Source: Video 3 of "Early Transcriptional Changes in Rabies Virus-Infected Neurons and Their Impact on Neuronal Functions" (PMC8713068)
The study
The authors infect neurons differentiated from human stem cells with rabies virus, either wild type (Tha) or a mutant with four amino acid changes in the matrix protein (Th4M), and examine gene expression and spontaneous neuronal activity.

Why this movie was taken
It is one of a set of example recordings of spontaneous activity in non-infected, Tha-infected and Th4M-infected cultures. The file has no label or caption; from the file order it is probably the Th4M condition, but this is unsure. Neurons from human iPSC-derived progenitors were differentiated for 2 weeks; infected cultures received virus at MOI 3 and were imaged 5 days later. Cells are loaded with Fluo-4 AM, a calcium indicator (grey, brighter when calcium rises). Single panel, 10X air objective, 37°C, 1.72 frames per second for about 4.5 min. The view is a 150 × 150 pixel crop, about 1.6% of the full field. No scale bar or clock.

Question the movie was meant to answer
Do individual neuron cell bodies show spontaneous calcium changes in this condition, and how often?

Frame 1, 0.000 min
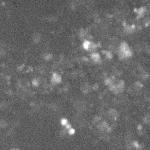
These are young human neurons, two weeks into differentiation from iPSC-derived progenitors and probably five days into infection with Th4M rabies virus. When such a neuron fires, depolarization opens voltage-gated calcium channels. Calcium enters the soma, sometimes joined by release from the endoplasmic reticulum, and pumps and exchangers then clear it over seconds. Fluo-4 trapped in the cytosol reports that rise, so each transient stands in for a spike or burst; single spikes may be missed at 1.72 frames per second. Rabies virus replicates in the neuronal cytoplasm, usually without quickly killing the cell. In other work, Tha matrix protein restrains NF-κB-driven innate responses through RelAp43, and the four Th4M changes weaken that control. The recording asks whether infected somata still generate spontaneous transients, and how often.

At this moment the neurons load unevenly: broad, irregular somata, several clustered, hold a moderate signal above many barely visible neighbours, and neurites are not resolved. A few small, round bodies are far brighter, including a tight pair joined by a smaller one. They could be cells caught at high calcium, but their compact shape suggests rounded, dying cells or dye-rich debris. Fluo-4 is non-ratiometric, so one frame cannot separate calcium from dye load or thickness; only change over time will reveal activity.

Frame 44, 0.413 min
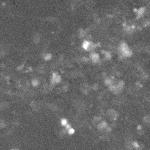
Several neurons, at least six, are already spontaneously active, each at its own pace. The small soma left of the bright central cluster makes two broad calcium rises in about 25 s: it peaks near 6 s, fades to about its starting level by 16 s, then climbs again and is still high now. Each rise takes about 3 to 5 s, as expected if a train of spikes keeps opening voltage-gated calcium channels and the loads add up before pumps and exchangers win. Without a voltage recording or channel blocker, store release remains possible; in other differentiating human neural cells, spontaneous transients drew on both outside calcium and internal stores (PMC5671755).

The lower soma of the lower-right group fires sharper transients, at about 10, 21 and 24 s, each filling the soma in 1 to 2 s and half clearing in 2 to 3 s. The brighter upper-right soma fires every 4 to 6 s, the fainter one below it at 13 and 21 s, and a faint soma near the left edge once at 5 s. These onsets do not line up across cells, so a focus or lamp change cannot explain them, nor is there sign yet of a shared network burst.

The compact, very bright bodies show no transient, which favours dying cells or dye-rich debris over firing neurons.

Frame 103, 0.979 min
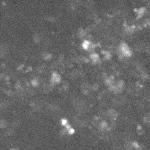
The small soma left of the bright cluster keeps cycling its calcium, and its neighbours fire alongside it. It peaks at 26 s, clears only halfway by 31 s before a second entry holds it up until about 40 s, then falls to a low at 47 s. It rises again to 55 s and is nearly back down now: about four rises in the first minute, 10 to 20 s apart. A thin process running from this soma rises and falls with it, about 1 s ahead. That fits a real neuron whose neurite shares the activity, since a thin process has more membrane for its volume and should fill and clear faster. Repeated spike bursts are the likely cause; cyclic store release remains possible.

The lower soma of the lower-right group fires at about 39, 50 and 55 s, so its earlier rises were part of a recurring pattern, on a schedule separate from the first cell's. The faint soma near the left edge is silent until about 35 s, then fires at 40 and 47 s and again from 54 s. The left-edge soma above it peaks at 31 s. In the upper-right pair the brighter cell pauses from about 44 s and the fainter one fires at 48 s after some 15 s at rest. The upper soma of the lower-right group stays flat. Activity is therefore widespread but unsynchronised.

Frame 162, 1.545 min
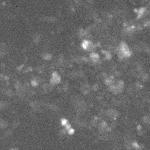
The small soma left of the bright cluster keeps firing, but one of its transients nearly fails. Between lows at 64 and 73 s it makes only a weak rise near 67 s, about a third the size of its usual ones. It then rises strongly to 79 s, clears only partly by 83 s and rises again to 88 s. The spacing therefore stays roughly 9 to 13 s while the size varies widely, which suggests bursts with different numbers of spikes rather than a long silence; varying store release would look similar. Its return to a low level shows that its pumps and exchangers still work.

The lower soma of the lower-right group fires a close pair at 72 and 77 s, then rests. The faint soma near the left edge behaves as if calcium entry outpaces clearance: it fires every few seconds from about 54 to 75 s, so its transients ride on a raised level, then it clears by 85 s and fires singly near 89 s. The fainter upper-right soma holds a similar raised level from about 64 to 73 s, while its brighter neighbour resumes single transients at about 60, 65, 78 and 85 s. Summed loads of this kind are expected when bursts come faster than the few seconds needed for clearance.

The large soma right of the cluster and the somata within the cluster show no transient. They may be silent, immature or firing too weakly for Fluo-4; flatness alone cannot be blamed on infection.

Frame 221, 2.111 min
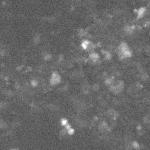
The small soma left of the bright cluster fires two more calcium transients of unequal size. Calcium reaches a low near 97 s, rises modestly to 102 s, drops by 110 s, then climbs more strongly to 118 s and is almost cleared now. The larger one also lasts longer, as a longer or denser spike burst would make it, though store release is still not excluded.

The other active neurons show how independent the cells are. The lower soma of the lower-right group fires only twice, at 99 and 118 s. The second coincides with the small soma's peak but begins some 5 s after that cell starts to rise, so a shared trigger is doubtful. The brighter upper-right soma fires in its densest run, every 2 to 10 s from about 104 s onward, with incomplete clearance between transients, while the fainter one below it fires at 100 and 121 s. The faint soma near the left edge fires at about 103 to 106 s, then goes quiet, and the left-edge soma above it fires several closely spaced transients.

A very faint soma just right of the small active one rises slowly from about 95 s and levels off near 120 s. Its change is several times slower than any transient here, so a gradual calcium rise or a small shift of the cell into focus is more likely than firing.

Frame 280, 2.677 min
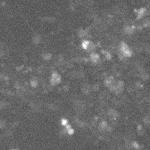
The small soma left of the bright cluster keeps producing calcium transients, now in closer succession. It peaks at about 135, 146 and 155 s, with lows near 130, 142, 150 and 161 s. Rises 9 to 11 s apart suggest more frequent spike bursts, from greater excitability or more synaptic input, and the repeated falls show that clearance still keeps up.

The lower soma of the lower-right group rests from about 127 to 137 s, fires at 140 s, then fires a pair at 152 and 157 s that holds its calcium up. Its peaks fall partly between those of the small soma, so the two share no common rhythm. The left-edge somata and the fainter upper-right soma also continue, the latter at 128, 132, 149 and 160 s. The brighter upper-right soma slows and its level drifts down from the earlier high run, as it would if fewer spikes left more time for clearance. A second soma at the left edge, quiet before, begins small transients, first clear near 142 and 151 s, so cells can be recruited within minutes.

The very faint soma right of the small active one eases back only partway after 130 s. Its slow change is still not firing. The somata in and around the bright cluster remain flat.

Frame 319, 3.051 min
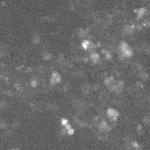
A previously silent neuron now fires: the upper soma of the lower-right group, at rest through 179 s, fills with calcium in about 1.2 s and is at its peak by 181 s. The rise is about twice the size of the small active soma's largest transient. A soma-wide rise this fast fits a strong spike burst opening voltage-gated channels better than slow calcium overload in a dying cell, though rapid store release could look similar. Its decay, not yet seen, will be the test. Three minutes of silence therefore did not mean the cell was dead or unable to respond.

The lower soma of the same group rises at the same time. It begins within about a second of its neighbour and is near its own peak by 182 s. The nearby spaces at the same distance stay flat, so this is not glow from the brighter cell. Shared input or a direct connection is possible, but the lower cell fires often, so one coincidence may be chance.

The small soma left of the bright cluster stays high from about 163 to 175 s, its longest elevation since the first minute, and is low when the two cells rise. Sustained firing or merged bursts would explain that plateau. The faint soma near the left edge builds to its highest level by 172 s and then clears, and the two upper-right somata fire at about 162 to 172 s. Activity continues across the field without a common burst.

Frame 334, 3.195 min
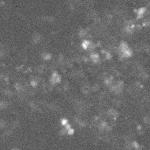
The upper soma of the lower-right group clears its calcium load, so its rise was a true transient and not the lasting overload expected of a dying cell. It stays near its peak for about 4 to 5 s, begins to fall at about 186 s, is half cleared by about 189 s and is close to its resting level now. The flat top suggests that calcium entry continued for a few seconds, as in a prolonged spike burst, before pumps and exchangers gained the upper hand. Partial dye saturation could also flatten it, and store release remains possible.

The lower soma of the group falls slightly after its shared rise, then fires a second, larger transient at 187 s while the upper cell is already clearing. The event was therefore not confined to one cell, but the two soon part, which argues against lasting coupling.

The small soma left of the bright cluster begins to rise at about 183.5 s, peaks near 188 s and is falling now. Its start, about 3.5 s after the upper cell's, is too late for a single synaptic delay of milliseconds. The brighter upper-right soma and the faint soma near the left edge also fire in this interval, on their own schedules.

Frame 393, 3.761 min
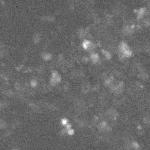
The small soma left of the bright cluster keeps cycling its calcium, with rises that shrink and come closer together. It clears by 199 s, rises strongly to 205 s, drops by 211 s, then makes smaller rises peaking near 215 and 223 s, the last only partly cleared before it rises again now. Spike bursts that begin before the previous load is gone would give this pattern, though store release remains possible.

The upper soma of the lower-right group stays at rest, so it recovered fully but did not repeat. The lower soma beside it does the opposite, with its densest run so far: transients at about 195, 198, 202, 208 and 214 s, the last among its largest, then full clearance by 221 s and another at 224 s. Two touching neighbours therefore differ greatly in excitability or input. The fainter upper-right soma holds a merged elevation from about 191 to 200 s and then rests, while the brighter one fires about every 5 to 8 s until 213 s and then sinks to a low level.

The end bead of the row beside the upper-right somata vanishes within one frame at about 209 s, while the neighbouring bead stays sharp. That is too abrupt for calcium clearance and too local for a focus change. It may be a dye-filled bleb that burst or a particle that came loose; I would not count it as activity.

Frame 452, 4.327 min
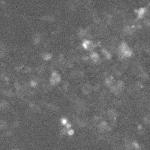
The small soma left of the bright cluster does not quieten but stays loaded. After a dip at 233 s its calcium is high from about 236 to 246 s, sags only slightly at 248 s, holds a second plateau to about 256 s and rises once more near 260 s. It never returns to its low level in this stretch. Firing that keeps pace with clearance would hold calcium up like this, with small bumps in place of separate transients; slow store cycling would look similar.

The upper soma of the lower-right group stays at rest, so its transient near 183 s remains its only clear event. The lower soma fires on at about 234, 242, 247 and 252 s. The faint soma near the left edge fires a merged burst around 232 s and then about every 6 to 10 s, and the second left-edge soma makes its largest rise at 253 s. The fainter upper-right soma fires at 233, 239 and 245 s. Its brighter neighbour fires near 230 and 241 s, rests, then rises strongly by 260 s.

Individual somata in this condition therefore generate and clear calcium transients often: six or so cells fire about 4 to 8 times a minute, one fired once, and the somata in the bright cluster show nothing. Whether infection changed that rate needs counts from whole non-infected and Tha-infected cultures.

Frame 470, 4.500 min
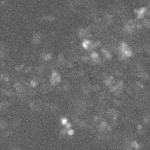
The neurons are still active as the recording ends. The small soma left of the bright cluster clears its long elevation: after the bump at 260 s it falls to a low near 265 s, makes a faint bump near 267 s and ends low. The clean fall shows that its pumps and exchangers can still remove the load after almost half a minute of raised calcium.

The lower soma of the lower-right group fires a double transient at about 263 and 265 s, and the faint soma near the left edge fires at about 263 s and rises again at the end. The brighter upper-right soma clears its rise from 260 s and both upper-right somata are rising in the last seconds. The upper soma of the lower-right group stays at rest.

The very bright compact bodies still show no transient. They have dimmed by about a fifth to a third since the start, but so have the silent somata, so bleaching or dye loss explains this better than falling calcium. In the tight pair, the lower body has moved slightly away from the small one beside it during the last minute, more than the whole field has drifted, which would fit a dying cell coming apart.

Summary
In these young human neurons, firing is expected to open voltage-gated calcium channels; calcium fills the soma, and pumps and exchangers clear it within seconds, a cycle Fluo-4 reports. At least eight somata made such transients. The small soma left of the bright central cluster cycled throughout, with broad rises about every 6 to 20 s, a long elevation from 163 to 175 s, and a raised level from about 236 to 256 s before it cleared. The lower soma of the lower-right group, two somata near the left edge and the two upper-right somata fired sharper transients, filling in 1 to 2 s and half clearing in about 2 s. Another left-edge soma became regularly active only after about 2 min. The upper soma of the lower-right group was silent except for one large transient, which began at 180 s and was over by about 193 s; its lower neighbour rose with it that once. The cells otherwise fired on separate schedules. Spike bursts are the likely cause, but store release was not excluded; in other differentiating human neural cells both outside calcium and stores contribute (PMC5671755).

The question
Yes, individual somata show spontaneous calcium changes here, and often. In 4.5 min the small soma made about 20 rises (a little over four per minute). The lower soma of the lower-right group, the two left-edge somata and the fainter upper-right soma each made about 18 to 27 (four to six per minute), the brighter upper-right soma about 35 (nearly eight per minute), and the late-starting cell about nine. One cell fired once, and a few very faint cells fired weakly. Somata in and beside the bright cluster were silent. Counts are approximate because close transients merge. The widely spaced frames above miss most of these events; the full-rate record shows them. The movie answers for single cells, but one small crop cannot give a rate for the culture. The two companion recordings, whose conditions are also unlabelled, have a similar handful of active somata, many firing about three to seven times per minute, so these crops alone show no obvious loss of activity. The Th4M label is unsure.

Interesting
1. Neighbouring neurons fired largely independently. Apart from the one joint rise in the lower-right group, only the upper-right pair showed a tendency, the fainter cell rising about 4 s after the brighter, far too slow for a single synapse. I am fairly sure of the lack of synchrony; it may mean that synapses are still few at two weeks and that firing is intrinsic. Glutamate-receptor blockers and tetrodotoxin, with faster imaging, would test this.

2. The upper soma of the lower-right group, silent apart from one transient that stayed high for several seconds, contrasts with the lower soma touching it, which fired about 26 times. The cells may differ in subtype, maturity or infection state. The difference is clear, but its basis is a guess. Staining the same cells for viral nucleoprotein and neuronal markers after imaging would test it.

3. The compact bright bodies never showed a transient, and in the tight pair the lower body moved away from its small connecting body during the last minute, which could mean a dying cell coming apart. Their dimming is no evidence, since silent somata dimmed as much. Confidence is low. Annexin V and propidium iodide, compared across conditions, would show whether they are dying cells and whether infection increases them.

